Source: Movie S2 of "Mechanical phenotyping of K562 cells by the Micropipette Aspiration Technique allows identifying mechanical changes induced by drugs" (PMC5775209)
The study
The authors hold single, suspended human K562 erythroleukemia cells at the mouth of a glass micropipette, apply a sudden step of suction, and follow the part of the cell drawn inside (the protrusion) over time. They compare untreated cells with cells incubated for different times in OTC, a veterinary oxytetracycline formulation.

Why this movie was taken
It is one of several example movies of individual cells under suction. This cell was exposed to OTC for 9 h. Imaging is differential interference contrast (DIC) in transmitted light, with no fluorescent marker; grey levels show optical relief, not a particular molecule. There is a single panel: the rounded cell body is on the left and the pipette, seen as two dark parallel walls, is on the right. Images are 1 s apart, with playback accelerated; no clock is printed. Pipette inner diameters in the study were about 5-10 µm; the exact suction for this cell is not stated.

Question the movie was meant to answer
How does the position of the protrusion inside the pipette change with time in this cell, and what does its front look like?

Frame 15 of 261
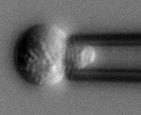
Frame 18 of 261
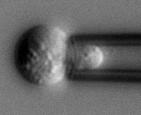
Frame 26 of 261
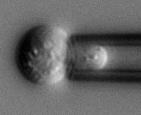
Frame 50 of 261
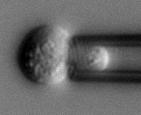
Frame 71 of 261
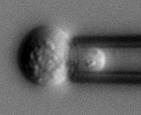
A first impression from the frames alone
The first failure differs from the later two: contents flood in at once, then later blebs stay clear. Seen: in the first failure the line behind the lobe breaks up within a few seconds and granules soon stand close to the new tip (frames 18-26). In the second and third, a granular old front persists behind a smooth, granule-free dome for ten seconds or more (frames 115-128 and 189-202). Known: membrane peeling from intact cortex gives a clear bleb, whereas a torn cortex lets organelles through. Inference: the mode of failure may switch from cortical rupture under the first load to membrane detachment from a rebuilt, finer-meshed cortex. Calling all three the same event would miss this.

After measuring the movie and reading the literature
First bleb fills with granules; later two stay clear
In one cell under steady suction, visible granules followed the first of three sudden bulges well past the old front within about 4 seconds, but in the other two they stayed near the old front for about 20 seconds; the cause is untested.

What is missing comes first. No actin or membrane label exists for this movie, so cortical rupture and membrane detachment cannot be told apart; and the contrast rests on 1 granule-filled and 2 clear blebs in 1 cell. None of the 5 other movies contains a comparable bleb.

What is seen is a leukaemia cell whose front gives way three times inside the pipette. In the first failure a lobe swells from the upper front at frames 13-15 with the old front still visible as an arc behind it. By frames 16-17 the arc is in fragments and granules follow. They lie 8 px past the old front by frame 18 and 13 px (about 4 um) by frame 40, and 8-10 px behind the new tip. In the second and third failures the clear granules stay near or behind the old front for about 20 s: medians -3 and -8 px, against +10.5 px in the first. Texture 6-14 px behind the tip is 4.37, 1.27 and 1.65, without overlap, and the difference survives brightness normalisation, debris masking and wider registration. Focus proxies are steady.

Some measurements narrow this. At low thresholds faint structures lie 2-3 px beyond the old front in the later failures too. Within 5-10 px of the tip the first and third failures overlap. And the second failure loses its smooth front line within seconds as well; only a granular band stays. So the difference is how far granules get, not whether a line is seen.

The inferred reading is that the old front is a granule barrier, lost soon after the first failure and kept after the later two. Detachment followed by quick break-up of the front fits the first event better than rupture from the start. Extra inflow during the initial creep remains a strong rival, although the third failure draws in the cell rear by at least as much and stays clear. Chance also remains.

The paper appears to plot this cell in Fig. 2c, tip position only, and Fig. S6 shows one clear-type bleb with its cortical layer recoiling. It describes all steps as blebbing and explains blebs as membrane detachment. Nearest in the literature are LifeAct imaging of suction-induced detachment in stem cells and detachment, rupture and mixed modes in vesicles. What is left as new is only the contrast between successive failures in one cell, worth a labelled experiment with many cells.

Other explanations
1. Bulk inflow (0.35 as a main contributor; overlaps with the best explanation). Failure 1 falls in the initial creep after the pressure step, and its tip advances about 20 px versus about 13. Against: failure 3 draws in the cell rear by about 4 px (frames 187-206), no less than failure 1 (11 to about 14 px by frame 40), yet stays clear; failure 2 shows no rear movement.
2. Granules attached to membrane or cortex and carried along (0.15). A dark spot rides behind the tip at frames 18-32. Against: the other granules lag and spread.
3. Different granule supply or short first tongue (0.15). Against: failure 2 also starts from a granular front. Failure 3 starts from a smoother one, so supply could matter there.
4. Chance difference between three events (0.2). Cannot be tested with one cell.
5. Focus, projection or display contrast (0.05). Against: steady focus proxies and brightness-normalised difference at 6-14 px; the overlap at 5-10 px remains.
6. Lumen debris seen through the bleb (0.03). Against: masked analysis.
7. Suction changed between failures (0.05). Against: Fig. 2c inset is near -30 Pa until about 210 s, if that plot is this cell.

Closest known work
Nearest opened, same assay: PMC4255193 (passages): stem cells under pipette suction with LifeAct; the membrane leaves the leading edge of the cortex with a sudden jump in length, then a new cortex forms. Differs: no comparison of successive blebs in one cell or of granule entry in the passages read.
PMC12139798 (preprint, passages): actomyosin liposomes bleb by 'Detachment' or 'Rupture', and some detachments end in cortex rupture, the mixed mode that best resembles failure 1. Differs: synthetic vesicles, no suction, no repeat failures.
PMC5775209 (source, passages): same cell, blebs described as detachment.
Found, not opened: PMC9037949 (cortex rupture in Dictyostelium), PMC5709380, PMC4632591, PMC6056535.
Left as new: only the within-cell contrast, 1 granule-filled first bleb followed by 2 clear ones under constant suction.

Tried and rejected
A leading-spot detector with a 4 px margin caught the bright cap in all three events; replaced by a 7 px margin and column-mean-subtracted texture. The first horizontal registration reached its 8 px limit late in the movie; repeating it with a 16 px range gave drift up to 10.4 px and left the result in place. Debris, focus drift, frozen frames and contrast scaling were tested. Not upheld: that only the first line breaks up (failure 2 also does); that granules come close to the tip (they stay 8-10 px, about 3 um, behind it); that no structure at all passes the old front later (threshold-dependent). Correction to my first draft: the cell rear does not move 1-2 px in every event, but about 3, 0 and 4 px.

